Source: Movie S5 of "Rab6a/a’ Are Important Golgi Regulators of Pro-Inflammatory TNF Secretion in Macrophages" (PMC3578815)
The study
The authors use RAW 264.7 mouse macrophages to ask what the Golgi GTPase Rab6 does in Golgi organisation and in the trafficking of the cytokine TNF. They use fluorescent Rab6, inactive Rab6 mutants and Rab6 depletion, with or without activation by LPS.

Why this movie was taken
It is the recording without LPS of live macrophages expressing Rab6a(T27N)-GFP, a GDP-bound dominant negative mutant (green). The caption names only this construct, but the text and the red signal indicate co-expression of p230(GRIP)-mCherry, a marker based on the trans-Golgi network golgin p230 (red; yellow where it overlaps green). Right: colour merge. Left: the same field in inverted grey (dark means bright signal), probably the p230 channel alone; the panel is not labelled. Widefield deconvolution microscope, 60x objective, 37 °C. Stated as 5 min at 0.5 s intervals, but the file has 301 frames, which would fit 1 s per frame over 5 min; the frame interval is therefore unsure. No clock or scale bar is visible.

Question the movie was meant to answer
How do p230-labelled membranes look and behave over time in unstimulated cells expressing the mutant Rab6a?

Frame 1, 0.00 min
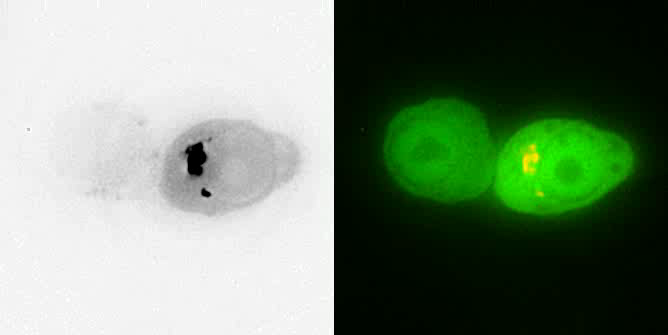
These are two RAW 264.7 macrophages in which the trans-Golgi network (TGN), the sorting station where cargo leaves the Golgi, is being tested for its dependence on Rab6. Normally Rab6 loads GTP, sits on Golgi membranes and recruits effectors, including motor adaptors and golgins, that help shape the Golgi and release carriers. Rab6a(T27N) stays GDP-bound and should block that cycle, probably by tying up exchange factors. The p230 GRIP domain attaches to the TGN through a different GTPase, Arl1, so it can report the membranes even when Rab6 is inactive. In macrophages, p230-labelled tubules and carriers are known to transport TNF after LPS; without LPS, this recording gives the baseline.

The mutant fills both cells diffusely, with no Golgi-like concentration of its own, as expected of a mainly cytosolic, inactive Rab. Yellow at the Golgi therefore need not mean that the mutant is bound there, since p230 overlaps a bright cytosolic haze. Only one cell clearly expresses p230: its TGN is a compact, lobed cluster to one side of the probable nuclear region, plus a smaller, apparently separate element, over a faint cytosolic pool. No long tubules are evident, but one frame cannot show whether carriers form or whether the mutant caused this arrangement.

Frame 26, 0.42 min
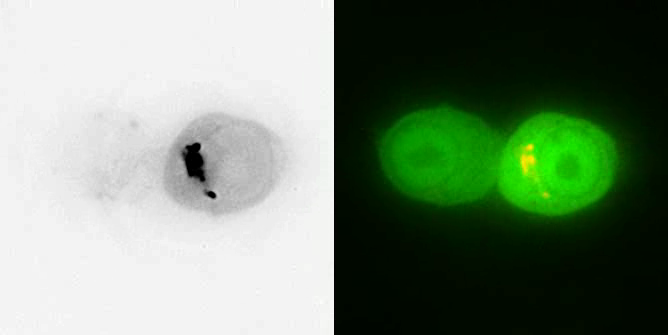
The p230-expressing macrophage seems to draw in the protrusion on the side away from its neighbour and round up over about 25 s (half that if frames are 0.5 s apart). The far end moves inward by about a tenth of the cell's length, which actomyosin contraction outpacing protrusion could do. However, a round, mutant-excluding compartment near the tip fades as the outline rounds, and the neighbour's outline changes too, becoming lower and broader toward the contact. A slow drift of the focal plane through a sloping tip would look the same, so retraction is possible but not shown.

The TGN keeps its place beside the nucleus, probably held by microtubules and their motors, but it is not static. Its lower end draws out toward the smaller element, and a faint p230 strand now nearly bridges the gap. The element I called apparently separate may therefore be joined by a thin tubule, although membrane shifting into focus could look similar. Small p230 spots appear briefly near the cluster, but none can be followed outward, so carrier release is not established. The mutant remains diffuse. Inactive Rab6 thus leaves some TGN remodelling possible here.

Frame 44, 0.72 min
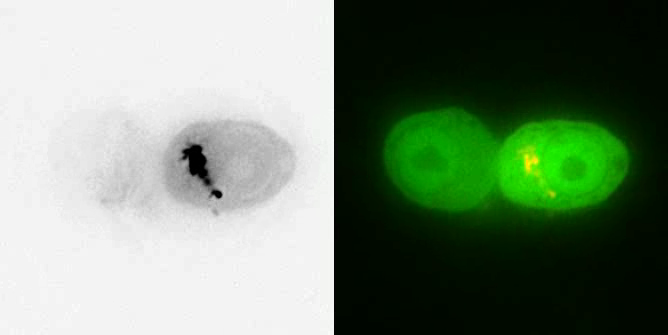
The p230-expressing macrophage has probably kept the protrusion it seemed to lose. From 0.45 to 0.48 min its far end is suddenly back almost where it lay at the start, carrying a round compartment that excludes the cytosolic mutant, and about 3 s later both are lost again. Fine detail sharpens and blurs in both cells at the same moments, so a brief move to another focal plane explains this better than a protrusion pushed out and withdrawn within seconds. The compartment is probably the one dimly visible in the tip at 0.00 min, a vacuole or macropinosome that persists. From about 0.55 min the cell lengthens and narrows more slowly, which could be spreading or further drift in focus.

The TGN again stays beside the nucleus while its edges remodel. Its upper end frays into short projections, and a thin p230 line, probably a tubule, is seen briefly curving along the nucleus before it is lost from view. The strand to the smaller element becomes beaded and almost continuous, strengthening the case for a connection. A faint spot beyond that element stays put rather than travelling. Short tubules thus seem possible despite inactive Rab6, but carrier release remains unproven.

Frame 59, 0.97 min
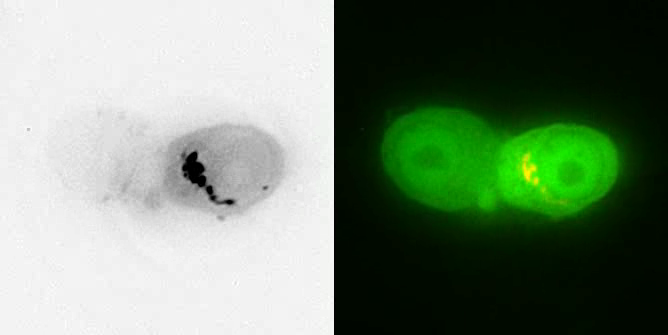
The TGN extends its lower arm into a clearer tubule despite the inactive Rab6. The compact end element stretches from about 0.80 min, then bends along the nuclear margin, ending as a thin p230 process with a denser tip. The beaded chain behind it persists over successive frames, so the element is probably continuous with the main cluster, although fine gaps cannot be excluded. Microtubule motors probably pull the membrane, and Rab6-independent adaptors or residual endogenous Rab6 could suffice. The tip remains attached, so this is tubulation without visible release. A p230 spot appears across the nucleus only at the end; it could be a carrier, but its origin was not seen.

The cell's far end meanwhile draws in, through contraction or slow drift of the focal plane. A rounded bulge containing the mutant grows at the cell contact from about 0.83 min, probably a bleb or small ruffle. Its faint p230 haze hints that it belongs to the p230-expressing macrophage, though overlap leaves ownership unsure.

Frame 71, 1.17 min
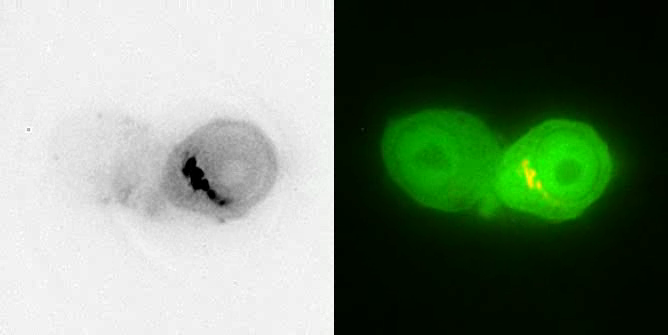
The TGN takes back the tubule it had just extended. The p230 process still reaches along the nuclear margin at about 1.03 min, then fades from its tip and shortens to a stub by 1.10 min, roughly 4 s on the labelled timescale. No detached p230 piece is seen moving on, so retraction fits better than release, probably by membrane tension once motor pulling fails. Tilting out of focus as the cell rounds could look similar. The beaded arm behind it remains. The spot across the nucleus is gone within 2 s, so it cannot be counted as a carrier.

The cell meanwhile shortens and grows taller in outline, through cortical contraction or slow focal drift. The bulge at the contact swells until about 1.07 min and then shrinks, which favours a bleb. A sharper arc around the TGN-side margin and far side probably marks the nuclear envelope, making the dim central disc a likely nucleolus.

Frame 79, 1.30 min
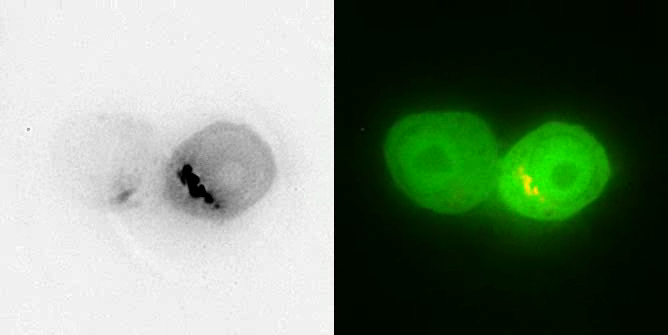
The macrophage finishes resorbing the bulge at the cell contact, which shrinks from 1.17 min and is nearly gone by about 1.25 min. Growth over about 14 s, then shrinkage over a similar time, fits a bleb whose membrane is pulled back as a new actomyosin cortex forms beneath it, although a small ruffle could also do this.

The TGN continues to gather in its lower arm: the faint p230 tail along the nuclear margin shortens, and the beads draw closer to the main cluster, leaving a small end knob. At the same time its upper end gains a short lobe on the side facing the neighbour. No p230 piece is followed leaving, so remodelling without demonstrated release still fits.

In the neighbour, scattered faint p230-channel signal sharpens into one small elongated patch near the nucleus. This may be its own weakly labelled TGN gathering or coming into focus, so p230 expression may not be confined to one cell; an autofluorescent lysosome is another possibility.

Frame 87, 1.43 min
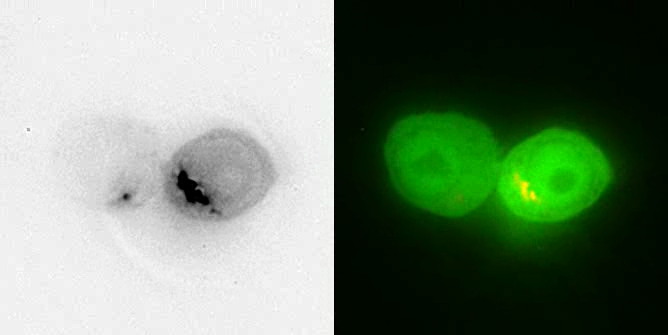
The TGN keeps compacting while its macrophage settles into a lower outline that tapers at the far end. The upper p230 tip draws down and merges with the lobe facing the neighbour, and the beads of the lower arm close up into a thicker block. The end knob dwindles to a faint remnant beside it. This fits continued retrieval of tubular membrane into the main cluster, probably by dynein-driven clustering or membrane tension, though a change in tilt as the cell reshapes could contribute. Tiny p230 specks fringe the cluster late on, but none is followed away. The tapered far end sharpens only in the last second or two and may be the start of another protrusion.

In the neighbour, the elongated patch becomes a compact spot with a faint tail by 1.35 min, then stays put. That persistence argues for a real organelle, but the abrupt sharpening could be refocusing, and a TGN fragment and a lysosome both remain possible.

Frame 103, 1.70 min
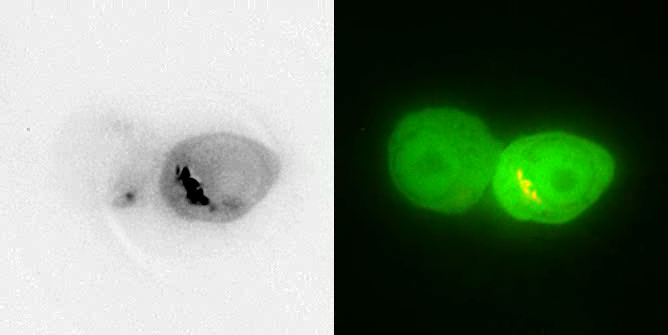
The p230-expressing macrophage now lengthens, mostly by spreading on its TGN side toward the neighbour. Its far end advances only slightly and stays blunt, so the protrusion I suggested there has not developed. On the underside near the TGN, a blurred glow of mutant fades from about 1.57 min as the cell margin there fills out, ending slightly notched. This could be a raised fold or bleb settling back into the cell body, or simply coming into focus.

The TGN stops compacting and loosens at its upper end. From about 1.62 min the block splits into short parallel p230 elements, probably tubules or cisternal edges separating. A small spot beside them at 1.65 min is gone by 1.70 min, so it is not evidence of a carrier. The lower remnant stays small, while a faint p230 patch emerges late along the nuclear margin, perhaps out-of-focus TGN membrane. Inactive Rab6 still permits local remodelling.

The neighbour's spot blurs but persists, so its identity remains open.

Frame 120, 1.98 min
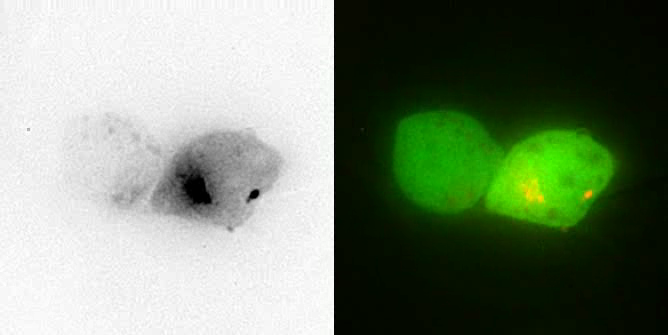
The TGN again reaches along the nuclear margin and now has a strong p230 body at the far end of that path, the best candidate yet for membrane leaving the cluster with Rab6 inactive. A strand leads to a broad patch at 1.75 min, blurs, then returns at 1.88 min with a gap near its middle. By 1.93 min the patch is a dense body with a tail pointing back to the TGN; by 1.98 min the tail has gone and the body barely moves. This could be a tubule breaking and rounding up under membrane tension, but the nuclear outline and nucleolus fade from view as the focal plane changes, so the body may have been there already, still joined out of plane. The brief spot across the nucleus at 0.97 min lay close to this place and may have been a glimpse of it. My earlier reading of tubule retraction is therefore less secure.

The same focus change brings angular corners and mutant-excluding pits, probably vacuoles or macropinosomes at another level of the cell rather than new ones. The neighbour's spot blurs away and scattered faint puncta come into view at that moment too, which does not decide between a TGN and endolysosomes.

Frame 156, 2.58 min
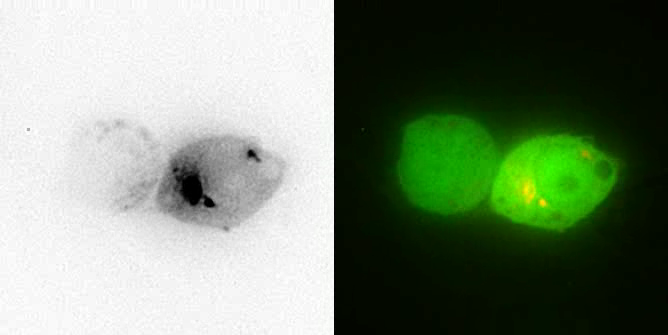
The macrophage now moves a p230-labelled body independently of its TGN, the clearest evidence so far that a separate carrier can travel while Rab6 is inactive. The body follows the far nuclear margin, slows by about 2.28 min, runs nearly a fifth of the cell's length in about 5 s (2.33 to 2.42 min), then stalls and sprouts a short tail by 2.58 min. This stop-and-go movement, with stretching and rounding, fits a motor-driven carrier on microtubules, although cell reshaping or an out-of-plane tether could contribute. Its detachment was not captured, so the mutant's effect on release remains open.

On its side facing the neighbour, the TGN holds a short p230 process from 2.12 min, and a longer curved one runs along the cell margin from 2.30 to 2.37 min. The long one is gone by 2.40 min, leaving a few specks; this is the most extended tubule so far, but no piece is followed away. On the nuclear side a knob emerges by 2.28 min on a narrowing neck, still attached. The large mutant-excluding vacuole at the far end, probably the one seen at 0.48 min, is clear again from 2.08 min. The p230 body passes beside it without labelling its rim, so fusion is not evident.

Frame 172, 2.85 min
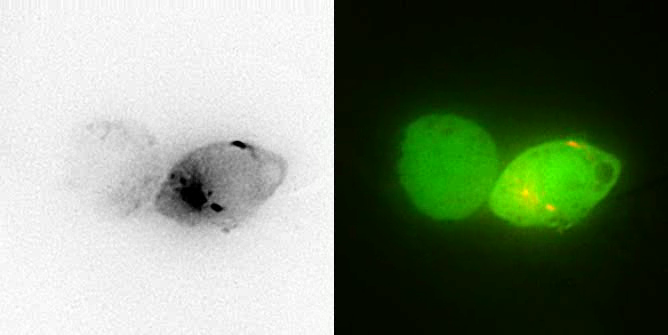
The TGN holds out its knob on a thinner neck but does not clearly release it. The knob stays pressed against the cluster until about 2.72 min, its neck thins at 2.77 to 2.80 min, and a pale gap opens. Even so, p230 signal between the two stays above the cytosolic level and the knob hardly moves away, while deconvolution can sharpen such gaps beside bright membrane. A stretched tether is therefore at least as likely as scission. In HeLa cells, Rab6 works with myosin II and KIF20A to cut carriers from the Golgi, and blocking those motors leaves long tubules attached (PMC5665954). An uncut knob would fit inactive Rab6 but does not prove the link.

The older body pauses beside the vacuole, briefly rounding at 2.63 min during a focus shift. It grows a tail toward the vacuole, stretches, and from about 2.77 min travels on along the cell margin in the same sense around the nucleus, flattened against it, with the tail trailing and then fading. This fits a pull from the front with the rear held near the vacuole. Lying under the plasma membrane does not show fusion, and its signal persists.

The TGN's end facing the neighbour also loosens into small elements, none followed away.

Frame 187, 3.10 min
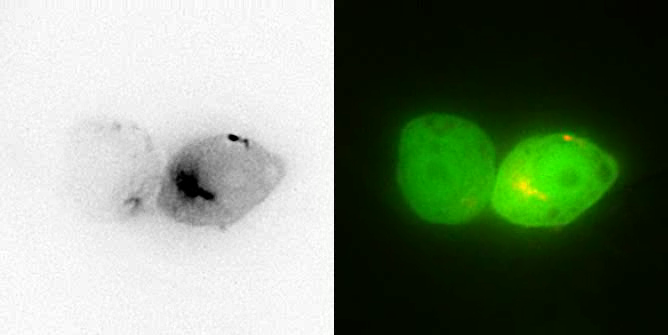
The TGN keeps its knob and draws it partly back. A thin p230 bridge shows by about 3.00 min, and by 3.10 min knob and cluster form one thick arm. A tether that was too thin or out of focus at 2.85 min, now thickened by membrane flow or shortened by dynein pulling, is the simplest explanation; true scission followed by re-fusion is possible but less likely. The loose elements facing the neighbour also gather into the cluster.

The older body stays separate under the cell margin, creeping on a little and then stopping. It stretches at 2.93 min, then becomes a dense head with a thin tail trailing toward the vacuole end, hooked by 3.07 min. The tail may be membrane held back by an anchor or pulled out by a motor; no fission is visible yet.

In the neighbour, a hooked p230-channel patch re-emerges near the contact as the nucleoli sharpen. Its earlier dissolving was therefore probably defocus, and a weakly labelled TGN is possible again.

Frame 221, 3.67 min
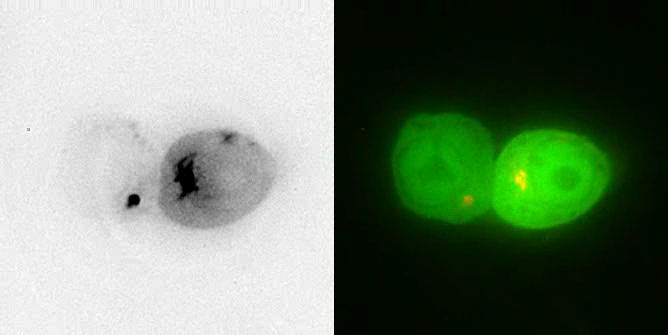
The older p230 body now appears to divide while Rab6 is inactive, the clearest sign of membrane fission so far. Its tail gathers into a bead by 3.20 min. The bead lies closest to the larger head at about 3.27 min, then moves off: their spacing has grown by half at 3.42 min and more than doubled by 3.53 min, though the last step spans a change of focus. This fits a tubule pinching off and rounding up under membrane tension, although a tether too thin to see could remain.

From 3.42 to 3.45 min the macrophage abruptly loses its corners and vacuole while the body blurs and the neighbour's hooked patch becomes a dense body. Simultaneous change in both cells points to a new focal plane, so some earlier rounding was probably optical too. The TGN's knob, narrow-necked at 3.38 min and apparently separate at 3.42 min, vanishes with that shift but is back beside the cluster when focus partly returns at 3.52 min. It has therefore not travelled off, and its release is unproven. By 3.57 to 3.67 min the TGN is upright, with finger-like projections and thin curved tubules beside the nucleus.

The neighbour's compact, stable body makes p230-labelled TGN membrane more likely, though a lysosome remains possible.

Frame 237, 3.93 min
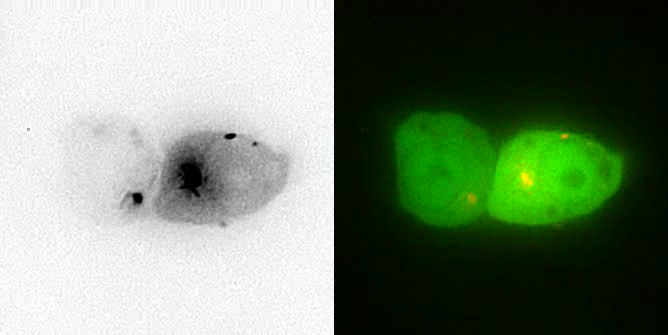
The older p230 body and its small fragment remain two separate bodies under the cell margin, which strengthens the case that membrane divided while Rab6 was inactive. Both are blurred at first, sharpen at 3.85 min, blur again and return crisp at 3.93 min in nearly the same places, with a gap wider than the larger body. They are therefore parked rather than travelling, perhaps docked or held by cortical actin. Their fusion with the plasma membrane is not seen.

The TGN draws in its finger-like projections and thickens into a block by 3.80 to 3.88 min, while a thin curved p230 element becomes visible on its side facing the neighbour. Its fate is unclear, because between 3.88 and 3.93 min the focus shifts in both cells: the TGN becomes star-shaped with short spikes, and the macrophage regains its angular far end. The neighbour's dense body also regains its hook, so its earlier condensation was largely optical, and a tubule-bearing TGN becomes likelier than a lysosome.

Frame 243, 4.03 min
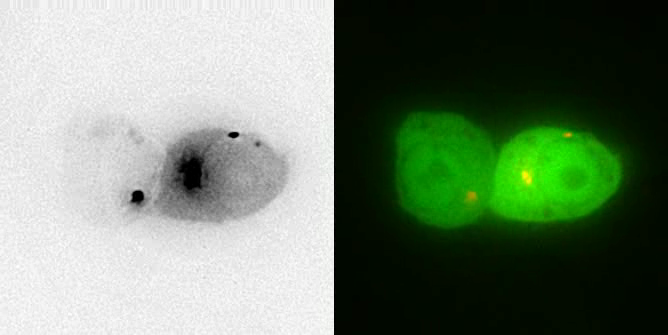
The macrophage keeps its secretory membranes almost in place over these 6 s. Most of the apparent change comes with a focus shift by 3.95 min, when both cells change at once: the TGN's star-like spikes give way to an upright block, the far end looks smoother and the neighbour's hook disappears. The spikes are probably tubules in another plane rather than membrane retracted within a second.

Beside the main TGN, toward the neighbour, small p230 elements persist from 3.95 to 4.02 min, then become hard to separate from the cluster as focus changes again. They may be short tubules or nearby vesicles that join it out of plane; none is followed away.

The older body and its fragment shift slightly together, keeping their spacing. The fragment blurs and resharpens while the larger body stays dense, perhaps because they lie at different depths. This supports two parked carriers, but shows neither transport nor fusion with inactive Rab6 expressed.

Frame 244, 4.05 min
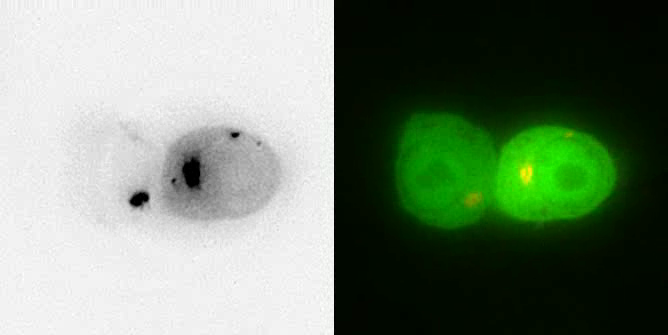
The macrophages show no clear biological event over this single frame, about 1 s or less. Both cells change together: the pointed far end looks rounder, both likely nucleoli sharpen and the neighbour's p230-positive body broadens. A new focal plane explains this better than cell contraction and membrane remodelling at the same instant.

The new plane does clarify how the TGN is arranged. Its blurred fringe gives way to a compact block, and one p230 spot now stands clear of it toward the cell contact, near where a faint element lay a moment ago. The spot is therefore probably one of the small elements noted earlier brought into focus, either a separate vesicle or the tip of a tubule joined out of plane, and not a carrier just released.

The older body and its fragment keep their places and spacing, so they still look parked. The neighbour's body now appears lobed with fine projections, which further favours a TGN over a single round lysosome.

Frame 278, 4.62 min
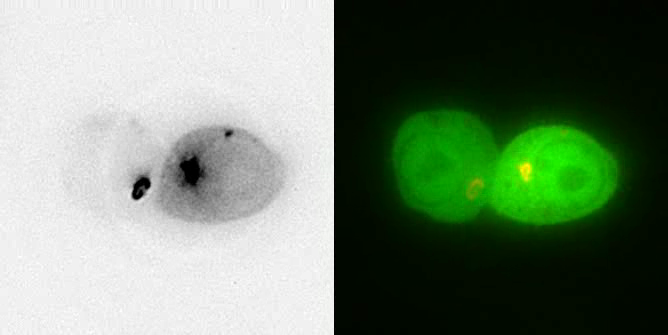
The TGN appears to keep a fine tubular outgrowth toward the cell contact while Rab6 is inactive. The isolated p230 spot gains a curved row of faint elements leading back to the cluster's lower end by 4.15 min, so a beaded tubule now seems likelier than a free vesicle. This arc fades by about 4.43 min, through retraction or defocus. The cluster meanwhile becomes shorter and broader, with a bulge and short spikes on its nuclear side, probably membrane redistributing within the TGN.

The older body stays under the cell margin, changing its tilt and length without leaving, which suggests tethering. Its fragment grows faint and is not evident at 4.62 min; focus loss is as plausible as fusion or departure.

The neighbour's p230 body opens into two linked lobes, then a loop around a pale centre. A folded TGN ribbon fits, but a vacuole-like endosome with a labelled rim is possible. The p230-expressing macrophage looks more tapered at its far end only in the last seconds, as focus begins to shift, so this need not be a change of shape.

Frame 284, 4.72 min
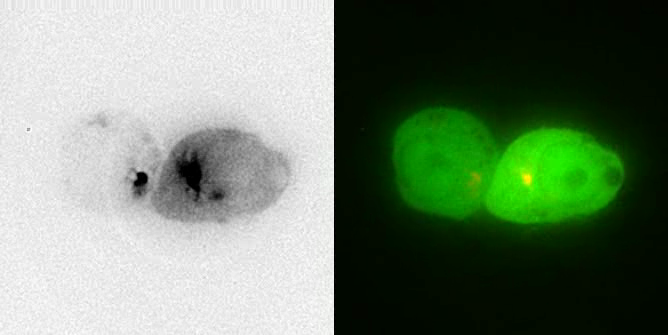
The TGN has a thin tubule on its lower arm side while Rab6 is inactive. A fine, straight p230 process appears there at 4.65 min, looks bent by 4.68 min, then shorter and thicker at its base by 4.70 to 4.72 min. Both cells change focus between 4.63 and 4.65 min and the plane keeps moving afterwards, so the tubule's existence is better supported than its growth, bending or shortening.

That shift also explains why the older body fades at the margin, so fusion cannot be inferred. The far-end vacuole reappears, suggesting it persisted out of plane. The neighbour's loop becomes a dense head with a hazy tail, favouring folded TGN membrane over a round endosome.

A p230 body sharpens from faint haze beside the tubule at 4.70 min and looks elongated at 4.72 min. It lies almost where the TGN's knob was last seen at 3.52 min, so it is probably that knob returning to focus, now with no visible neck. It may have detached unseen, but more than a minute later it has still not been carried away.

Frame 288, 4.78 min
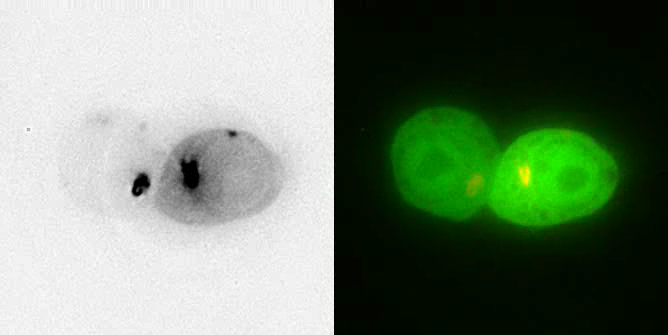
The macrophages keep their p230 membranes largely in place over these 4 s, and focus sweeping through both cells reveals how those membranes are layered. At 4.73 min, the plane that shows the far-end vacuole, the TGN has a ragged fringe. The body beside its lower tubule is dense and round, and a faint p230 spot lies at the nearby cell margin. By 4.75 min that body is only haze, and by 4.78 min the lower tubule is lost too. Defocus explains this better than fusion or retraction within about a second.

A p230 body meanwhile sharpens under the opposite margin, where the older body was parked. It is probably the same one, which argues that its earlier fading was not fusion with the plasma membrane.

The neighbour's p230 body sends out fine branching processes in the first plane and forms a hooked loop in the second. This favours a folded, tubule-bearing TGN, and means its switch from loop to dense head was mostly optical. Tubules thus exist with inactive Rab6 expressed, but no release is seen.

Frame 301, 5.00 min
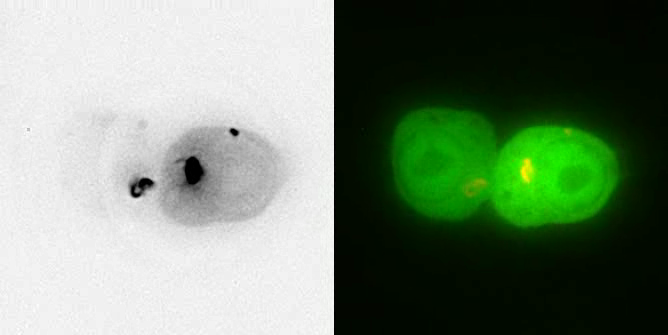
The TGN draws into a compact spindle, then puts out fine processes again while Rab6 is inactive. Its two upper prongs are gone by 4.82 min, probably absorbed or out of focus, and the block then slowly broadens. At 5.00 min a thin p230 process reaches from its upper end toward the cell contact, with a fainter one below. Both are probably tubules, but whether they grew or came into focus is unclear.

The body under the margin sharpens by 4.82 min and then barely moves for about 11 s, which supports tethering over transport or fusion. The neighbour's p230 loop becomes two linked loops, then opens into a hook, fitting a folded TGN ribbon. The p230-expressing macrophage gains a shallow indentation along its underside, probably local cortical contraction.

Over the recording, the TGN stays clustered yet forms tubules, and separate bodies exist, but scission at the TGN was never securely seen. Without a control cell here, Rab6's contribution cannot be judged.

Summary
The TGN sorts cargo into tubules and carriers. Rab6 normally supports this by recruiting effectors, including the motors that help cut carriers free (PMC5665954), whereas p230's GRIP domain attaches through Arl1 and can mark the TGN when Rab6 is inactive. The mutant stays diffuse throughout, while p230 labels a compact TGN beside the nucleus. That TGN remodels constantly: its lower arm extends to about 1.03 min, shortens by 1.10 min and compacts by 1.43 min, and a long curved process lies along the margin facing the neighbour at 2.30–2.37 min. A separate p230 body appears by 1.98 min, travels in a stop-and-go manner past the vacuole, continues the same way round under the cell margin by 2.85 min and then mostly stays there. It apparently divides at 3.20–3.53 min, the two parts moving apart. A TGN knob looks nearly separate at 2.85 min, is joined by 3.10 min, looks separate again at 3.42 min, and probably lies at the same place at 4.70 min. Fine TGN processes return at 4.65 and 5.00 min. The macrophage probably blebs (0.83–1.25 min), but much of its apparent retraction and rounding, and the coming and going of its far-end vacuole, follows focus shifts, as at 0.45–0.53 and 3.42–3.45 min. The p230 panel's contrast is also rescaled frame by frame, so its darkness cannot be compared over time.

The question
The movie answers this partly. In unstimulated macrophages expressing inactive Rab6a, p230 membranes form a juxtanuclear cluster, not scattered fragments (0.00, 1.30, 4.03, 5.00 min). This agrees with HeLa cells, where GDP-locked Rab6 or Rab6 depletion changes the Golgi ribbon little by light microscopy (PMC3735572). The cluster puts out short, mostly transient tubules (0.97, 2.33, 4.65, 5.00 min). At least one separate body moves (1.98–2.85 min) and then stays near the margin (4.03, 5.00 min). Secure scission from the TGN, sustained carrier output and fusion with the plasma membrane were not seen. By contrast, in the companion movie with wild-type Rab6a, also without LPS, a thin p230 tubule grows from the Golgi, comes free and splits in two within about ten frames. One cell in each movie, changing focus here and uncertain frame intervals mean this hints at, but cannot show, slower release with the mutant. TNF itself is not labelled.

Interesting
1. A p230 body remains under the plasma membrane from 2.85 to 5.00 min, with focus gaps. Rab6 normally recruits ELKS to promote docking of carriers and contribute to their fusion (PMC5474736), so a carrier stalled before fusion would fit, as would tethering by cortical actin. I am fairly sure it lingers, but unsure why. Fast 3D imaging with actin and TNF labels, pH-sensitive cargo and actin disruption would test this.

2. By 4.03 min, p230 membrane in both macrophages lies near their contact, in the neighbour as a hook or loop at 5.00 min. The Golgi may orient toward the contact, or these may be recent sister cells. Confidence is low with one pair, and the neighbour's membrane may simply have come into focus. Lineage tracking, a second Golgi marker and centrosome labelling across many pairs would help.

3. The mutant's signal over p230 membranes is only about 1.1 times the nearby cytosol, against about 2.2 times for wild-type Rab6a in the companion movie, and seems nearly as strong over the nucleus as in the cytosol. Unprenylated mutant or cleaved GFP could enter the nucleus. Confidence is low for the nuclear pool, because widefield haze contributes. Confocal imaging, fractionation and blotting for GFP would test it.

